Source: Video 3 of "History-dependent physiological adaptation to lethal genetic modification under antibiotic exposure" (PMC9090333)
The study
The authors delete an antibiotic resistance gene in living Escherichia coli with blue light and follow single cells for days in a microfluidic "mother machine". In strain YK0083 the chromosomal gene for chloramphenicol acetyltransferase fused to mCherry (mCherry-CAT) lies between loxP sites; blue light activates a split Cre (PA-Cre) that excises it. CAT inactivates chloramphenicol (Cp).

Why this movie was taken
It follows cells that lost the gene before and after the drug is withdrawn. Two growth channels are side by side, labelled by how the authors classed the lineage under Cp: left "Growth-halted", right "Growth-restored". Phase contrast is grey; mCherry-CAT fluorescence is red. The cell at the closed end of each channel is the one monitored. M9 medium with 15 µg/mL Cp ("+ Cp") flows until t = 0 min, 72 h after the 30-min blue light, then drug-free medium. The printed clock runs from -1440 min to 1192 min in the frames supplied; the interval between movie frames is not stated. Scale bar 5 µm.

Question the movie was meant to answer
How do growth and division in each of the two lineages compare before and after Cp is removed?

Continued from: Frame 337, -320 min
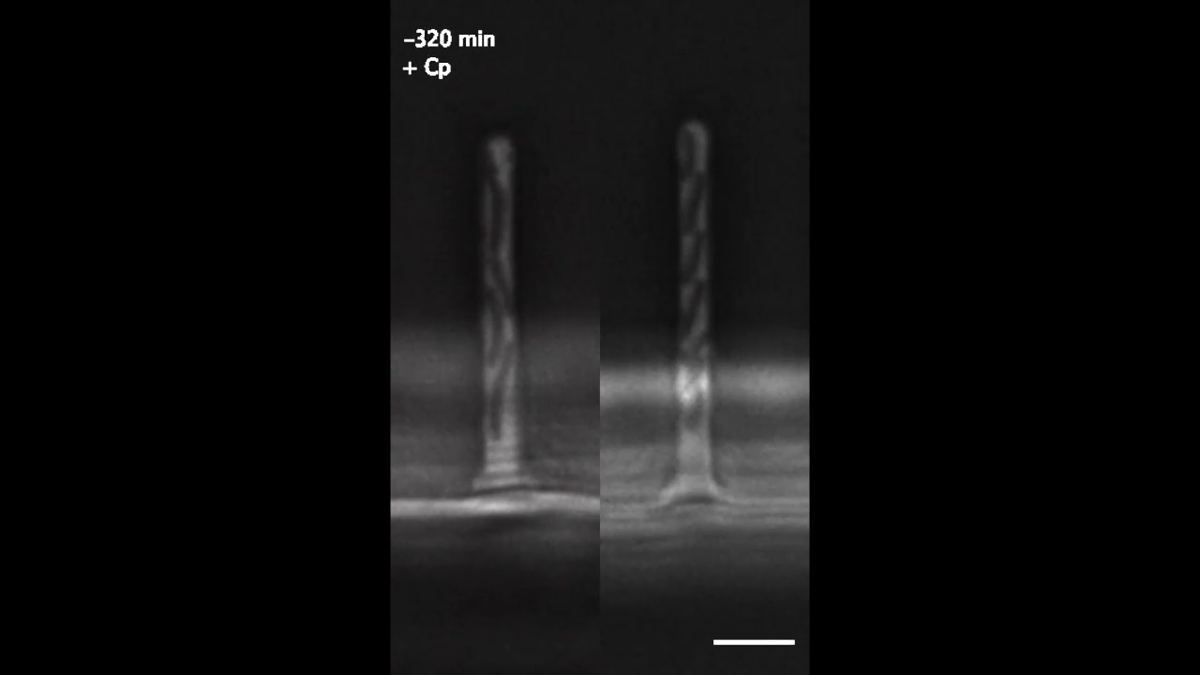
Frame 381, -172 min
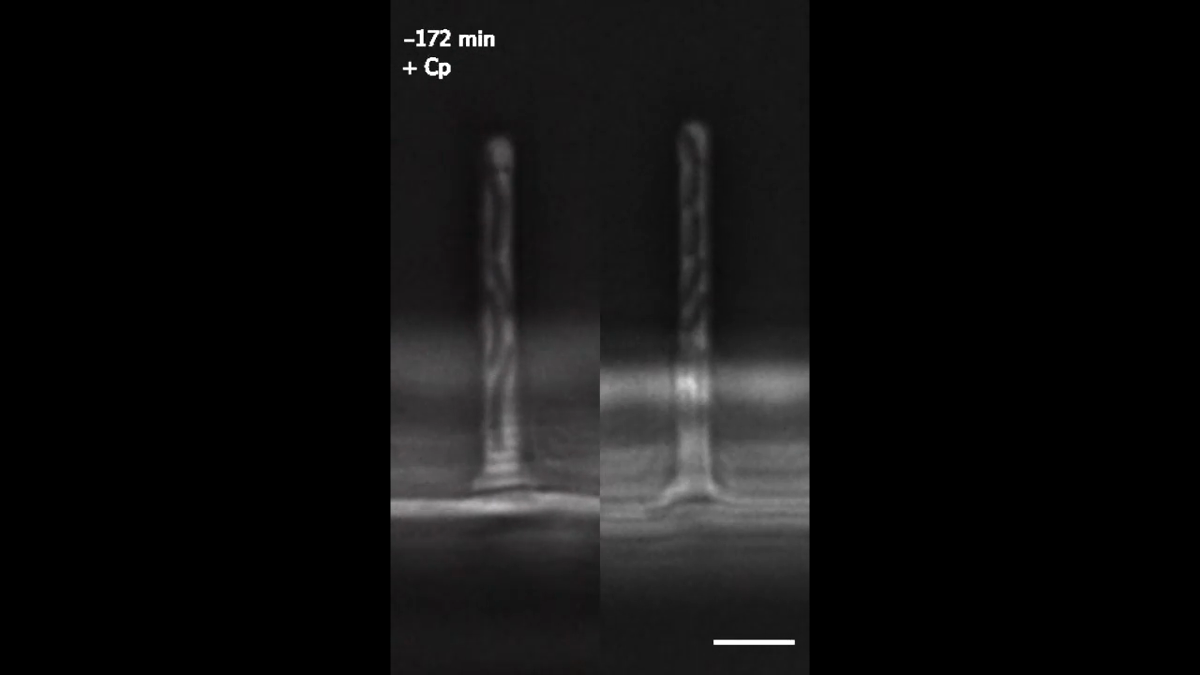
The growth-restored lineage keeps growing in chloramphenicol and now gives its clearest division of the monitored cell. At -292 min that cell lies lengthwise and spans about 4 µm, with a similar cell beyond it. A constriction near its middle shows at -280 min, and by -268 min a boundary separates two compartments of about 2 µm each, still there at -228 min. The cell beyond it becomes two compartments at nearly the same time. The cells are upright and the constriction comes first, so septation fits better than one rod sliding over another. Slowed translation must therefore still supply the FtsZ-based division machinery. Farther out, a cell reaches into the zone near the mouth around -248 to -228 min and is gone by -172 min, while the inner file stays full, so new biomass is replacing what leaves. The inner cells end partly slanted again.

The halted rods keep their arrangement, but the outermost pole moves about 0.6 µm nearer the mouth in these two and a half hours, faster than before, and the boundary below the innermost rod moves by about 0.1-0.2 µm. Very slow elongation could do this, although sliding could too. The changing texture at the closed end is the loose dark body moving about. mCherry-CAT remains undetectable in both files.

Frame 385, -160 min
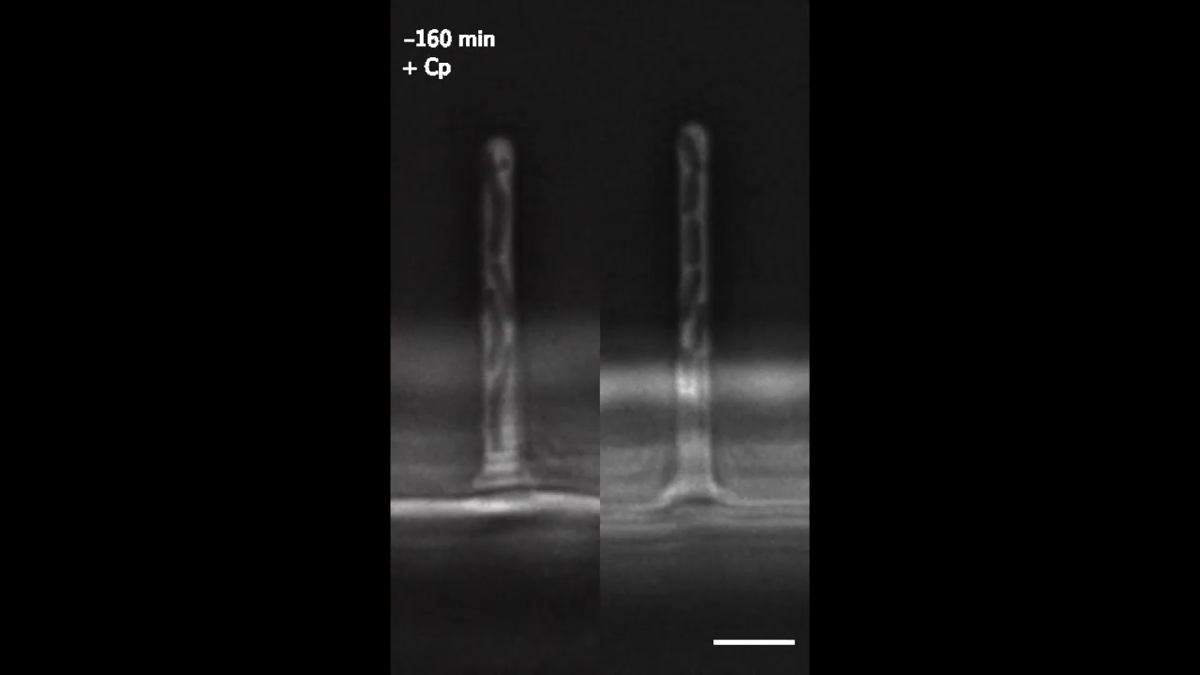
The growth-restored cells mainly realign in these 12 minutes; no new division can be assigned. By -160 min the inner cells lie nearly end to end, and successive boundaries mark compartments of about 3 µm. The slanted outer cells also straighten, the outermost reaching slightly nearer the mouth. Such a fast change is mostly rods sliding and rotating. Growth at a doubling time of several hours would add only about 0.1 µm per cell, although small gains summed along the file could contribute. The boundaries become clearer because cells are upright and focus sharpens, so they need not be new septa. Still, these short, distinct compartments fit a lineage that has kept dividing as it elongates, rather than filamenting.

The halted rods keep their overall arrangement. The darker patch at the closed end is the loose body at a new spot in the pale space, not a change in a cell, and a crisper boundary deeper in the file appears without displacement, more likely from slight tilting or focus than growth. mCherry-CAT remains undetectable in both lineages.

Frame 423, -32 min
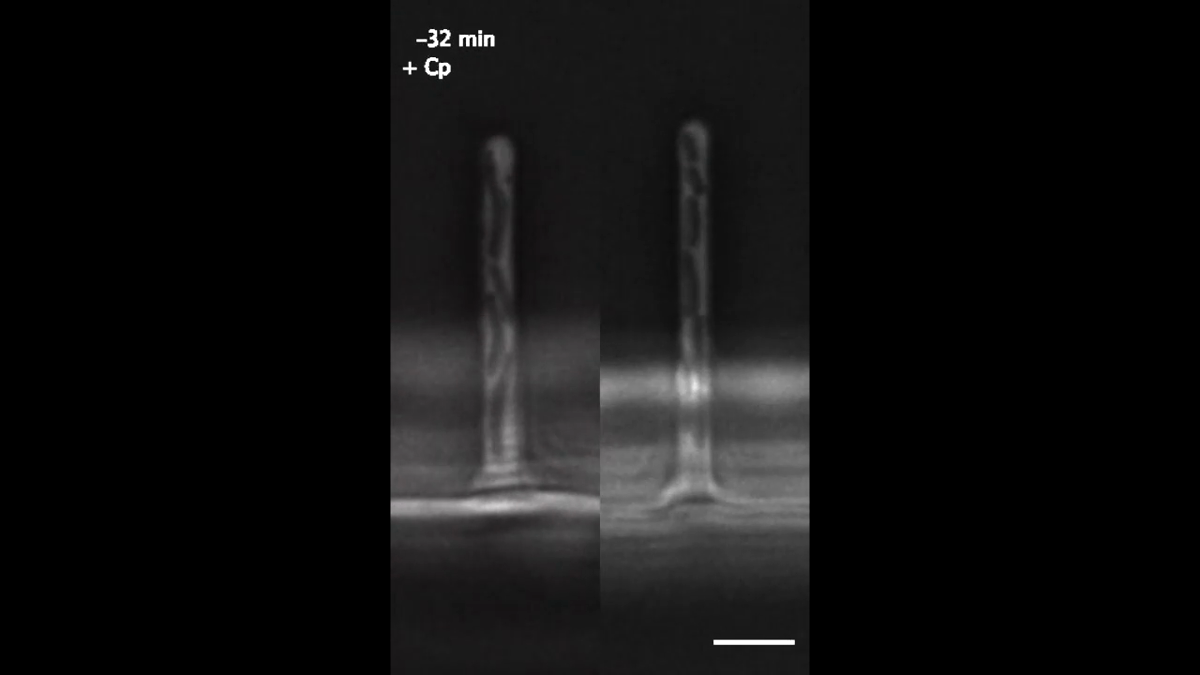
The growth-restored lineage again shows elongation followed by division in chloramphenicol. After a quick realignment by -140 min, the inner cells stay nearly end to end, so their movement can be followed. The monitored cell is then roughly 3.5-4 µm long, and boundaries beyond it move steadily outward while the closed end stays put. The third one travels nearly 2 µm by about -50 min, and the cells behind it gain about 20% in total length, which suggests a doubling time near 6 h.

Between -80 and -52 min a constriction and then a boundary appear within the space the monitored cell occupied, and the boundary persists at -32 min, leaving compartments of about 2.7 and 1.9 µm. A septum is likely, although the shorter compartment is tilted and overlap could contribute. With the division near -268 min, this puts about 3.5 h between the monitored cell's divisions. That is shorter than the file estimate, so the rate remains uncertain.

The halted rods keep their arrangement and show no septum, but they are no longer quite still. The boundary below the innermost rod moves outward by about 0.4 µm, as far as in the preceding 20 h, and the outermost pole advances by roughly 0.5 µm. This could be a first trace of growth under drug, or sliding. Neither file shows detectable mCherry-CAT. The lineages still differ greatly just before drug withdrawal.

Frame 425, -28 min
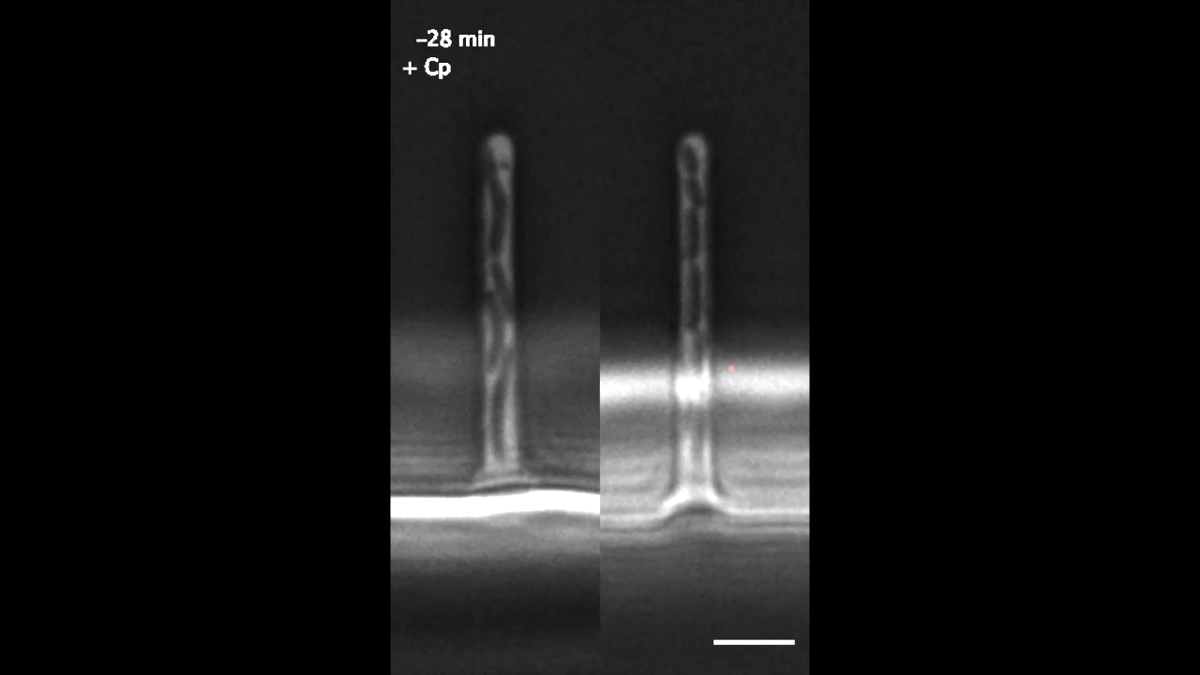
Neither lineage visibly grows or divides in these four minutes. At a doubling time near 6 h, a 3 µm cell would lengthen by only about 0.02 µm, far too little to resolve. In the growth-restored file, the boundaries all move mouthward by nearly the same distance as the closed end and the mouth itself, so this is image drift, not pushing by growing cells.

The boundary that probably marks the monitored cell's recent division is still there, and the short compartment beyond it looks slightly less tilted. That modestly favours a septum between sisters over two overlapping rods, though overlap is not excluded.

The halted cells keep their arrangement; a crisper edge near the closed end comes with a general contrast change. One tiny mCherry-channel spot lies outside the growth-restored channel, away from any cell. It is more likely noise or debris than mCherry-CAT, which remains undetectable in both files with chloramphenicol still present.

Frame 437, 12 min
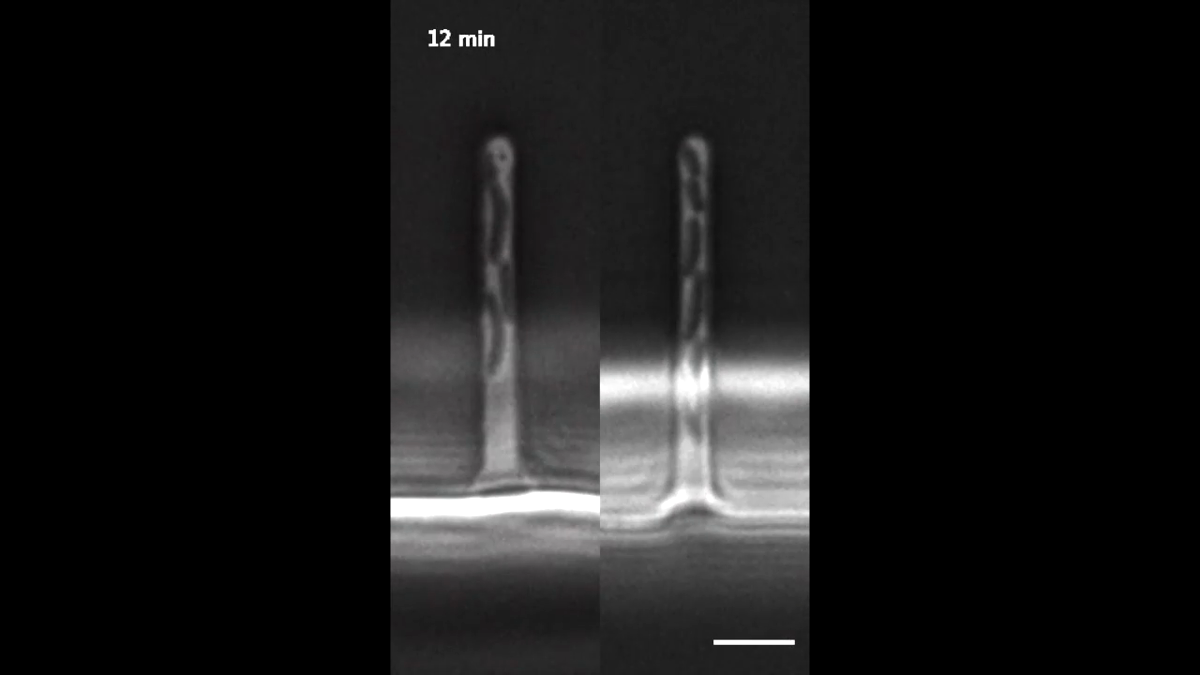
Both lineages now enter drug-free medium, but neither shows a growth response yet. Chloramphenicol binds ribosomes reversibly, so as it diffuses out of the cells translation can resume, probably within minutes; new biomass would take longer to become visible.

The abrupt event is mechanical: between 0 and 8 min an outer cell disappears from near the mouth of both channels, leaving empty space. Loss from both at once, right at the medium switch, points to a flow or pressure disturbance rather than pushing by growth or lysis. In the halted channel the lost cell is the long outermost one whose pole had crept to about 20 µm from the closed end, and the remaining file ends near 15 µm.

In the growth-restored file, the inner cells tilt and their boundaries sit about 0.5 µm farther from the closed end, mostly after 0 min, so repacking explains this better than growth. The monitored cell's probable division boundary persists. In the halted file the innermost rod keeps its place, but the next cells are rearranged by the same disturbance, which opens a pale gap below that rod by 8 min. The small dark spot at the closed end is the loose body, still wandering. mCherry-CAT remains undetectable.

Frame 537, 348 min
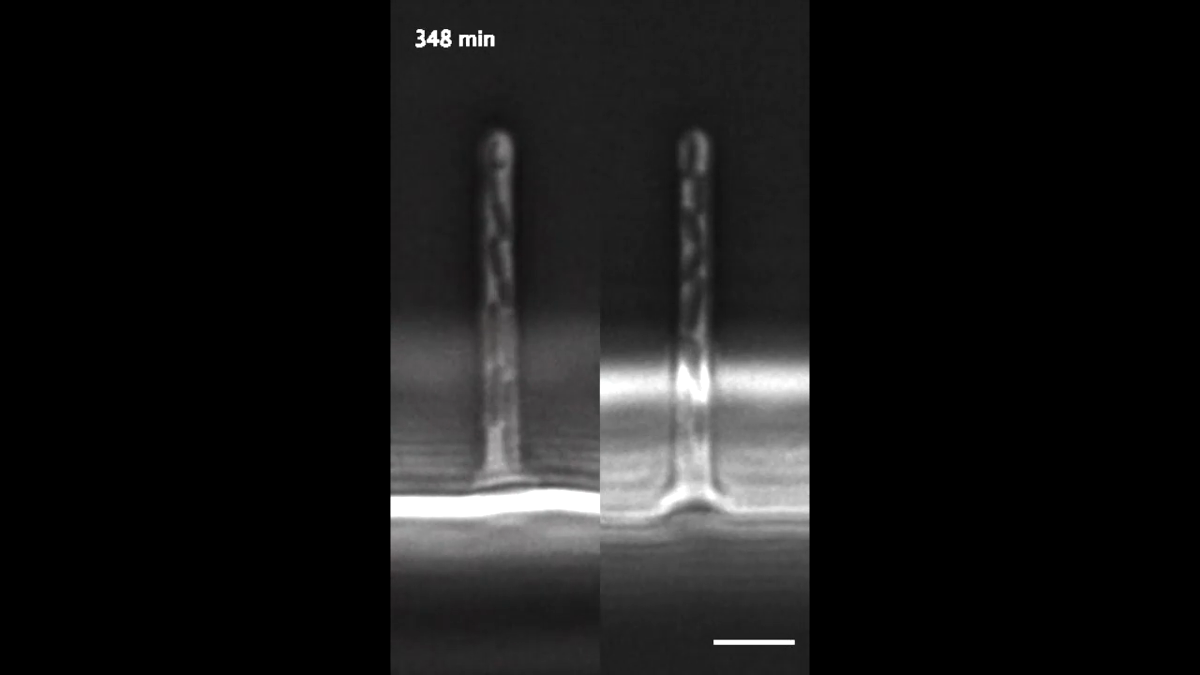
The halted lineage was dormant, not dead: once chloramphenicol was gone, it resumed growing after a lag of roughly two hours. The outermost halted cell's pole barely advances through 120 min, moves about 0.8 µm by 180 min, then another 3 µm or so by 240 min, when that cell is about 8 µm long, up from about 5 µm. It has left by 260 min. Division follows: a boundary appears across the innermost rod, about 5.5 µm from the closed end, at 200-212 min, and a second about 4.3 µm from the closed end near 264 min. Both persist and move outward, the first to about 10 µm by 320 min, giving a doubling time near 2 h. This rod lies nearest the closed end, so its divisions are probably those of the monitored cell. Growth-halted *E. coli* have resumed division after chloramphenicol removal elsewhere too [PMC10953537]. The lag exceeds likely drug efflux, so these cells probably had to rebuild ribosomes first. In other work strains with very few rRNA operons restarted later after ribosome-targeting antibiotics [PMC5296603].

The restored lineage refills the emptied mouth region by about 165 min. From about 110 min its outermost pole advances at roughly 0.1 µm/min, about three times its usual rate under drug, though loose cells also slide. mCherry-CAT remains undetectable in both, as expected if recovery reflects drug loss rather than renewed resistance.

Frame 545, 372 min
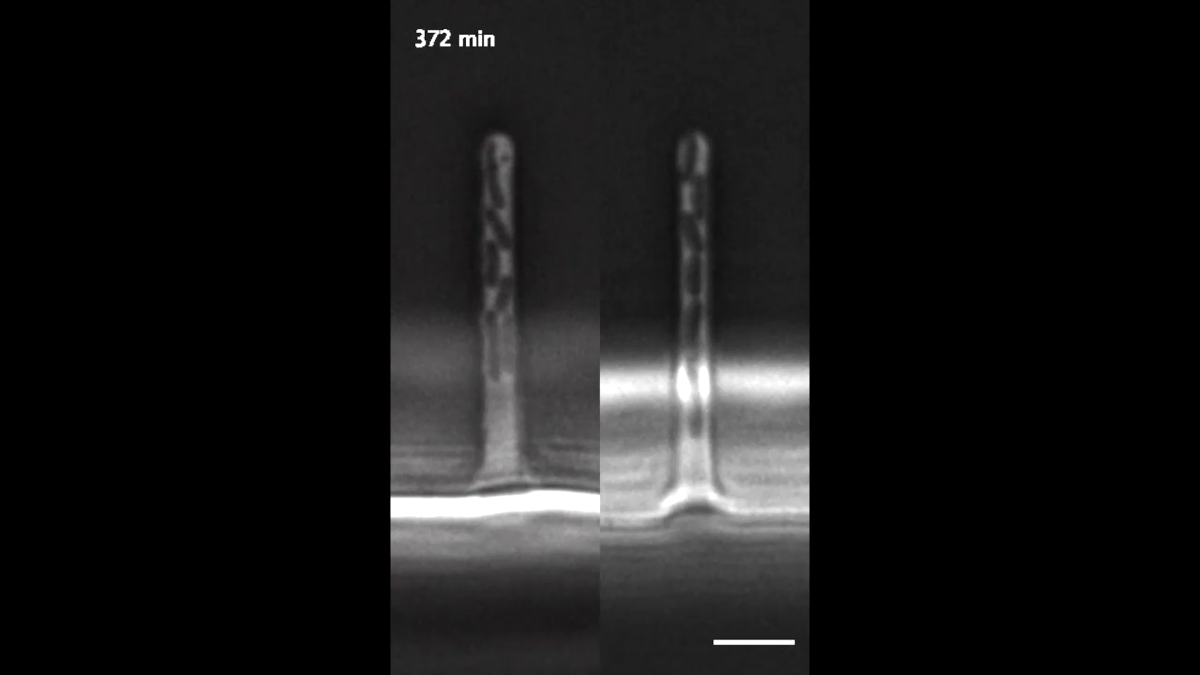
The recovering growth-halted lineage now sheds cells: between 348 and 360 min its outermost cells disappear, and the end of the file drops from about 20 to 14.5 µm from the closed end, leaving about 7 µm near the mouth empty. So fast a loss reflects flow carrying away cells near the opening, not lysis, since no remnant is seen. The earlier outward advance, rather than this loss, is the evidence for growth. The remaining outer pole then moves about 0.7 µm toward the mouth by 372 min, which resumed elongation could produce, although tilting could too.

Farther in, cells of roughly 2-4 µm become separately visible. A new boundary about 4.8 µm from the closed end separates the innermost rod from a slanted neighbour between 352 and 368 min. This is probably its next division, though the neighbour swings at the same time. Elongation is thus accompanied by division instead of filamentation.

The growth-restored cells straighten from slanted to nearly end to end, mainly by repacking, with no clear new division. Neither file shows detectable mCherry-CAT.

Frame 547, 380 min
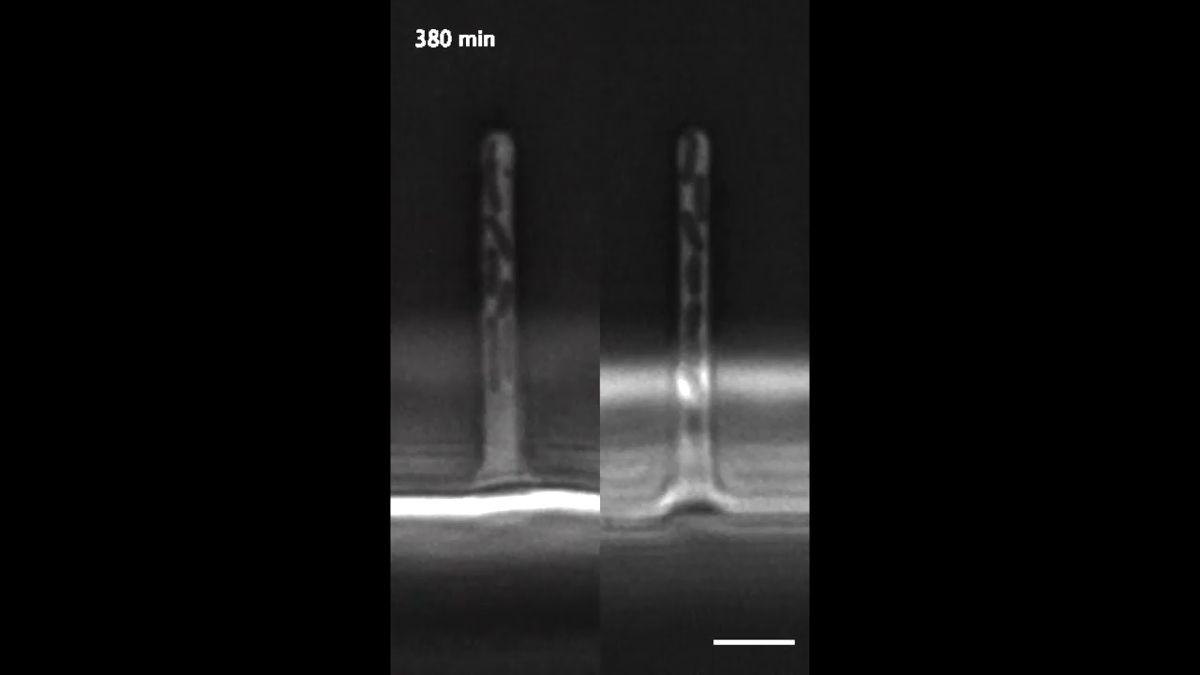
The recovering growth-halted lineage is still adding biomass. Its outermost pole moves about 0.6 µm closer to the mouth in eight minutes, while the closed end shifts slightly the other way. The slanted cells farther in move outward too, but by less. Displacement that accumulates along the file is what elongation of many cells would produce, whereas tilting of the outermost cell alone would not shift its inner neighbours. With the advance up to 372 min, the roughly 15 µm file has gained about 1 µm in 20 minutes, suggesting a doubling time of 2-4 h. Repacking makes this rough. Such growth would fit ribosomes now free of chloramphenicol. No new septum can be assigned, including in the monitored cell.

In the growth-restored file, an outer cell near the mouth becomes more oblique, and the outermost pole does not measurably advance. This is probably repacking, and slightly softer focus hides small gains. mCherry-CAT remains undetectable in both lineages.

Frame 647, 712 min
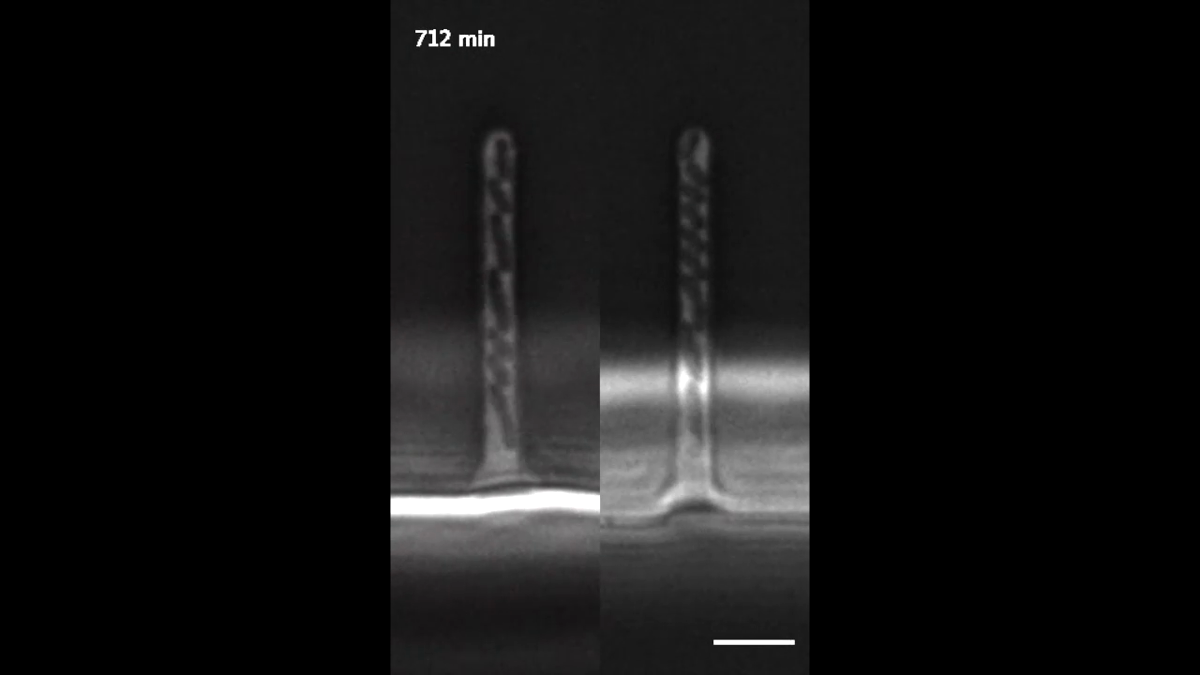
Both lineages now grow and shed cells in drug-free medium, so the difference seen under chloramphenicol has largely disappeared. In the recovering growth-halted file, the outermost pole repeatedly climbs to 19-20 µm from the closed end and falls back to 14-17 µm within minutes, first near 425 min. The fastest climbs are loose cells sliding out. Boundaries in the inner file are a better guide and spread apart with a doubling time of about 1.5-2 h.

The closed end changes abruptly between 400 and 408 min: the pale space beside the innermost rod fills with grey cell outlines across the channel's whole width, and the loose dark body is no longer distinct. Pressed cells have probably slid into that space, so the rod that held the closed end cannot be followed through this moment. From about 560 min one upright rod occupies the end. It lengthens and then abruptly gives way to a rod of about 2.5 µm beside a slanted neighbour, at 620-628 min and again at 708-712 min. These are probably divisions in which one daughter swings sideways.

The growth-restored file loses outer cells by 600 min, ending about 12 µm from its closed end, yet reaches at least 16 µm by 652 min. Sliding must contribute, but its inner boundaries also spread faster than under drug, as expected once its ribosomes are uninhibited. mCherry-CAT remains undetectable in both, so recovery needs no visible return of the enzyme.

